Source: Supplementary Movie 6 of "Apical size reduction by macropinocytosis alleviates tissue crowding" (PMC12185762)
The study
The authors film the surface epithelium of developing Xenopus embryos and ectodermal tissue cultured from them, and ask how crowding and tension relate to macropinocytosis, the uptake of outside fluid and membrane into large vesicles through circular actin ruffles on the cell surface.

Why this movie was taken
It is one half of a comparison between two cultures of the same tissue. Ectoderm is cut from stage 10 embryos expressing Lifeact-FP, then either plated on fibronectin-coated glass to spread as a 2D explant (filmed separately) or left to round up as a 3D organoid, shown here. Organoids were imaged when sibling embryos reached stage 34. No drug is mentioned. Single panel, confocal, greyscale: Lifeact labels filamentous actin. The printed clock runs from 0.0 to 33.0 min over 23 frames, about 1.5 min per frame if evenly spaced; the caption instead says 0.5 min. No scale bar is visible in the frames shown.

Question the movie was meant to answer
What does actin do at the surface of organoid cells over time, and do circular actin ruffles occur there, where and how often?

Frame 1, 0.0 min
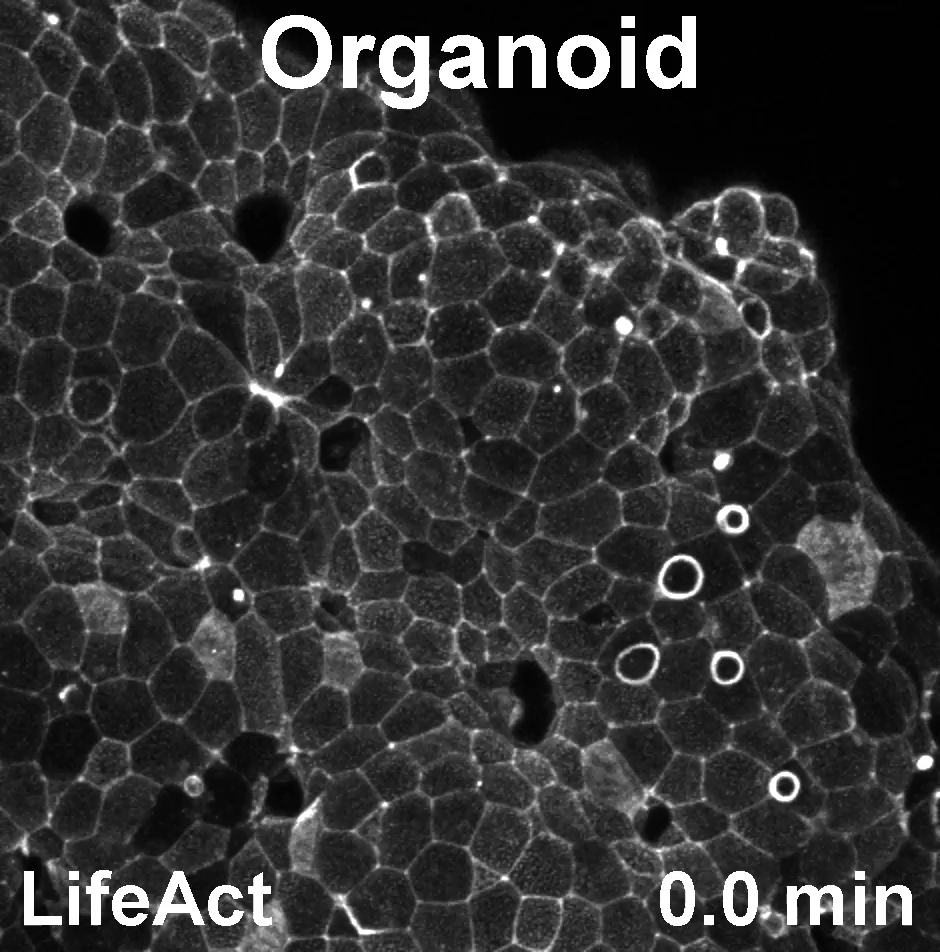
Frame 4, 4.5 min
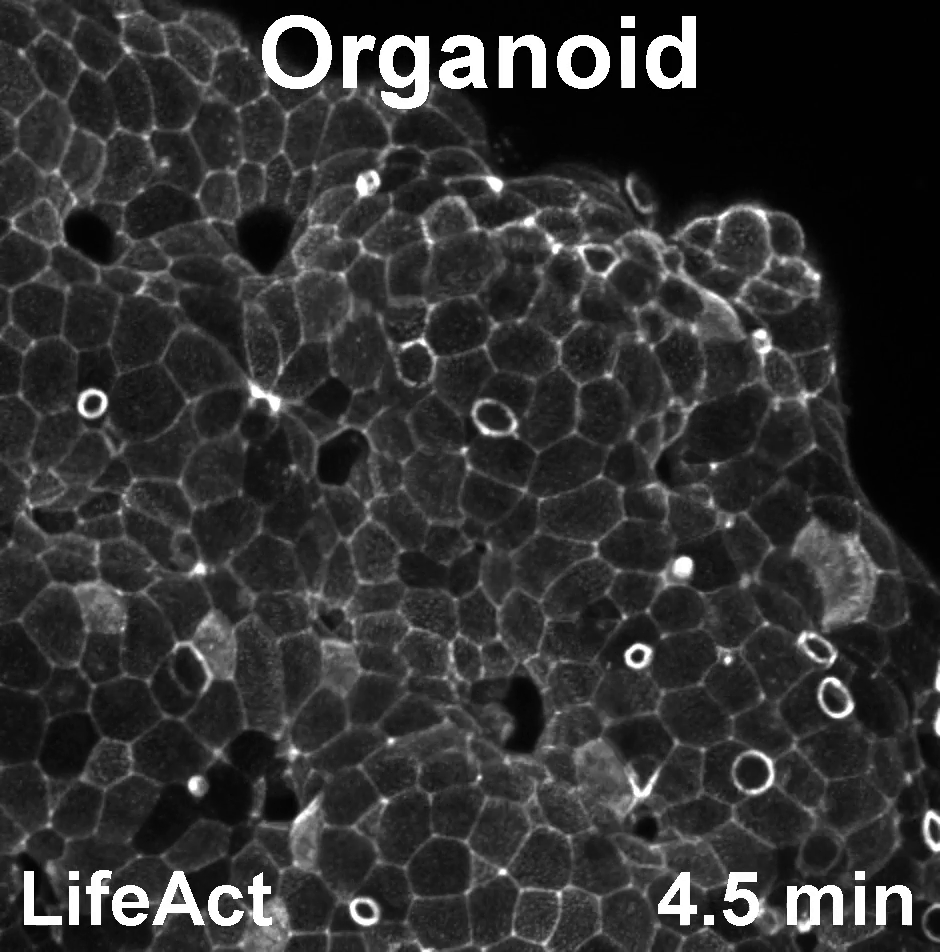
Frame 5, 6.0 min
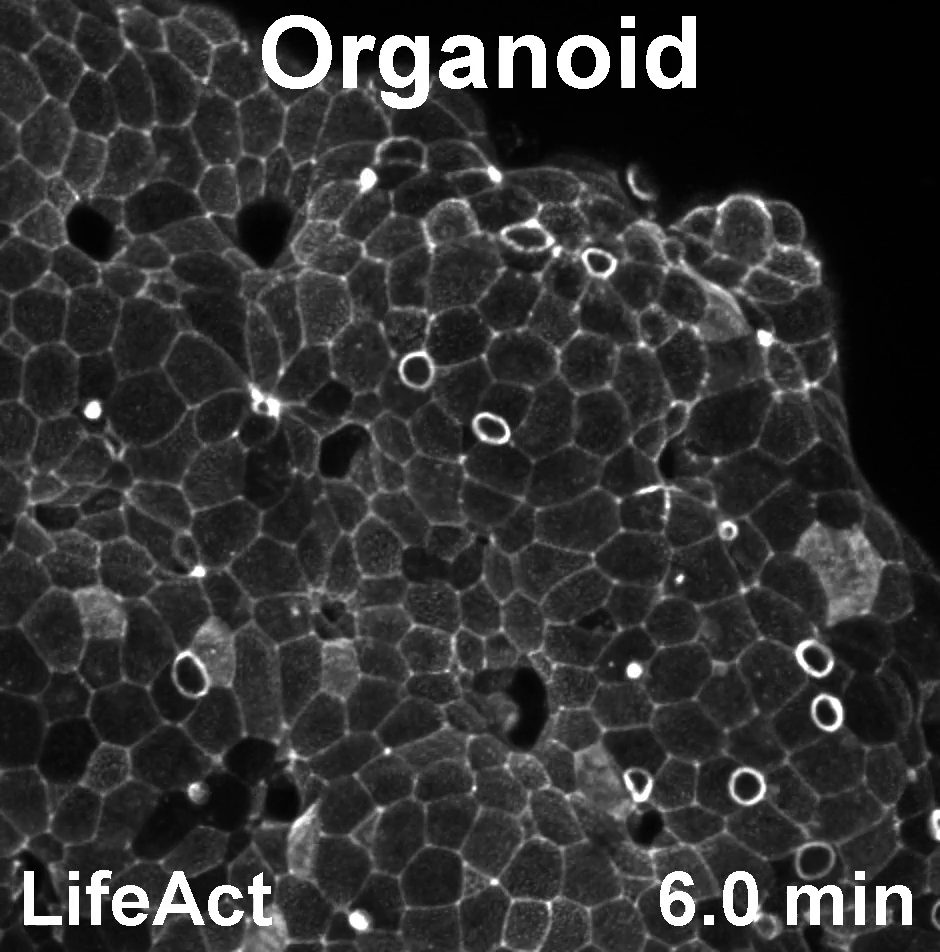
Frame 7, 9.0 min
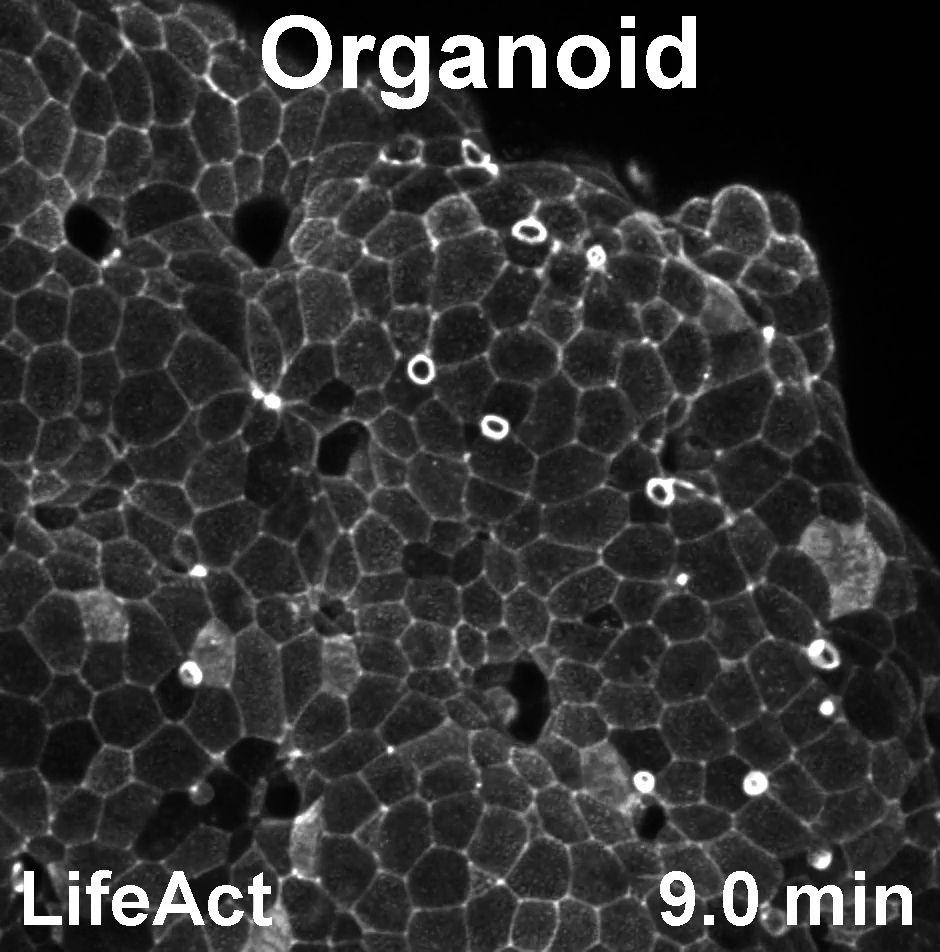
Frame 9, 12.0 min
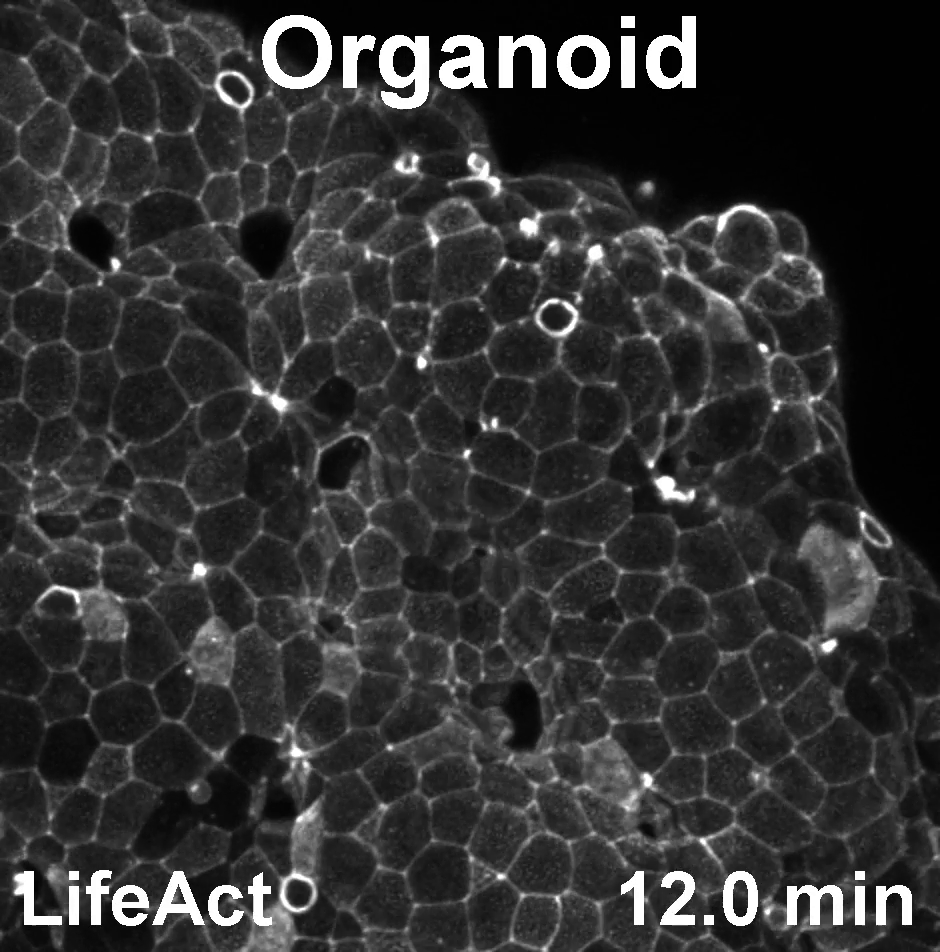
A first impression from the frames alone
A small hollow actin ring reappears where a closed ruffle had faded, then becomes a spot. Frames: a ring at 0.0 min is a solid spot at 1.5, fades through 3.0 and 4.5, then a faint small hollow ring stands at nearly the same place at 6.0, is a bright spot at 7.5 and is almost gone at 9.0. No wide rim or bright junction is visible before the second ring, unlike other starts. Established knowledge: internalised phagosomes and macropinosomes in some cells can transiently recruit a second actin coat. Inference: this could be actin recoating a newly sealed vesicle rather than a second ruffle, which would mark a step after closure that the background does not mention.

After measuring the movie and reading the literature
Small actin flare follows some closed rings
In one frog-skin organoid movie, 4 of 24 closing actin rings (5 with one seen only by eye) faded and then flared again as a small, short-lived ring or spot 3 to 6 minutes later at nearly the same place; whether this is actin re-wrapping the swallowed vesicle or a second tiny gulp is untested.

The decisive test cannot be run here: the organoid movie shows actin only, with no dextran, membrane or depth. So the recurrence is seen, and its cause is not.

Epidermal cells of the frog embryo gulp fluid with a ring of actin that closes to a spot and fades. The first reader saw one ring come back. It did: closed by frame 2, dim by frame 4, a small hollow ring in frame 5, a spot in frame 6. The second ring is 13 px across against 23 px for the first, and it is bright.

It is not alone. Of 24 closures, 4 flare again by rule and one more by eye, against 2 of 400 random sites and 9 of 426 sites close to the closures. Flares come 3-6 min after closure and last one or two frames. Shapes vary: two clear hollow rings, one faint arc, one U-shaped patch, one solid spot. Focus softens slightly in the dip before two of the five, which may exaggerate those dips but would not turn a spot into a hollow ring. All come from one organoid.

Is it a recoated vesicle? In Movie 3, an embryo in dextran, the filled vesicle stays under the closure site with a weak hollow Lifeact shell, averaged over eight vesicles, from about 4 to 12 min, absent there before closure. So a sealed vesicle with actin round it exists at the right place and time. But that shell only decays, and the flare rule finds 0 of 9 there. None flared in Movies 1, 2 or 7 either. That absence is weak: thinned to 3 min, the organoid traces keep only 1-2 of their 4 flares, and 4/24 against 0/18 gives p = 0.12. I make no claim that organoids differ from embryos.

The main rival, nearly as likely, is a miniature second ruffle. The ring-to-spot order fits and one case begins as a wider arc. Against it, flares end in under 3 min, whereas the paper gives 9.3 min per ruffle, and no broad rim comes first. Re-fusion with a squeezing coat is untested.

The paper's passages read, Figs 1, 2, 3 and 5 and supplements do not mention it. In human cells, newly sealed macropinosomes wear a transient actin coat (PMC8590015). What is left as new is a separate flare after that first actin has faded. Fast z-stacks in dextran with a membrane marker would settle it. If the caption's 0.5 min step is right, all lags shrink threefold.

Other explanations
1. A second, small ruffle at the same spot (about 35%). For: ring-to-spot order; ruffles favour junctions (Fig. 1g) and most of these sites lie by junctions or vertices; organoids ruffle often (Fig. 2f). Against: no wide precursor in most cases, and 1.5-3 min total against 9.3 +/- 2.3 min per ruffle. A ring that forms between frames is not excluded.
2. Re-fusion of the vesicle, or granule release, with a contracting actin coat (about 10%). Known for secretory vesicles (PMC6700138, abstract only). No release marker here.
3. Focus or drift (about 8%). Two of five dips coincide with softer frames; a refocus alone would not make spot, then hollow ring, then spot.
4. Chance overlap with neighbouring ruffles (about 7%). Local controls give 9 of 426, so about half an event of 24 is expected by chance.

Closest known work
PMC8590015 (Phafin2; opened by passages): newly sealed macropinosomes in RPE1 cells wear a dense actin/FilaminA coat with a transient Lifeact peak, then lose it. Same: actin on a sealed macropinosome near the surface. Different: cultured human cells and one coat; the passages give a second Phafin2 wave but no second actin burst. Left as new: a discrete flare after the closing actin has faded, at a minority of sites in an embryonic epithelium.
PMC2920849 (abstract only): Arp2/3 actin polymerisation affecting phagosome emptying. Repeated actin flashes on phagosomes are recalled from the wider literature, not verified here.
PMC6700138 (abstract only): actin coat compresses fused secretory vesicles; exocytosis.
PMC12185762 (source, opened): closure and dextran uptake, no second phase.

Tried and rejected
A loose brightness-recovery rule did not separate well (5/24 against 14/130; hits included refocus at f20 and neighbours) and was replaced by a compact rise-and-fall rule. A claim that flares are specific to organoids was dropped: p = 0.12, and thinning to 3 min loses 2-3 of 4 flares. Focus as sole cause rejected, but it may deepen two dips. Two of 11 Movie 1 tracks were not followable closures and were left out. Whether first and second rings belong to the same cell was not settled.

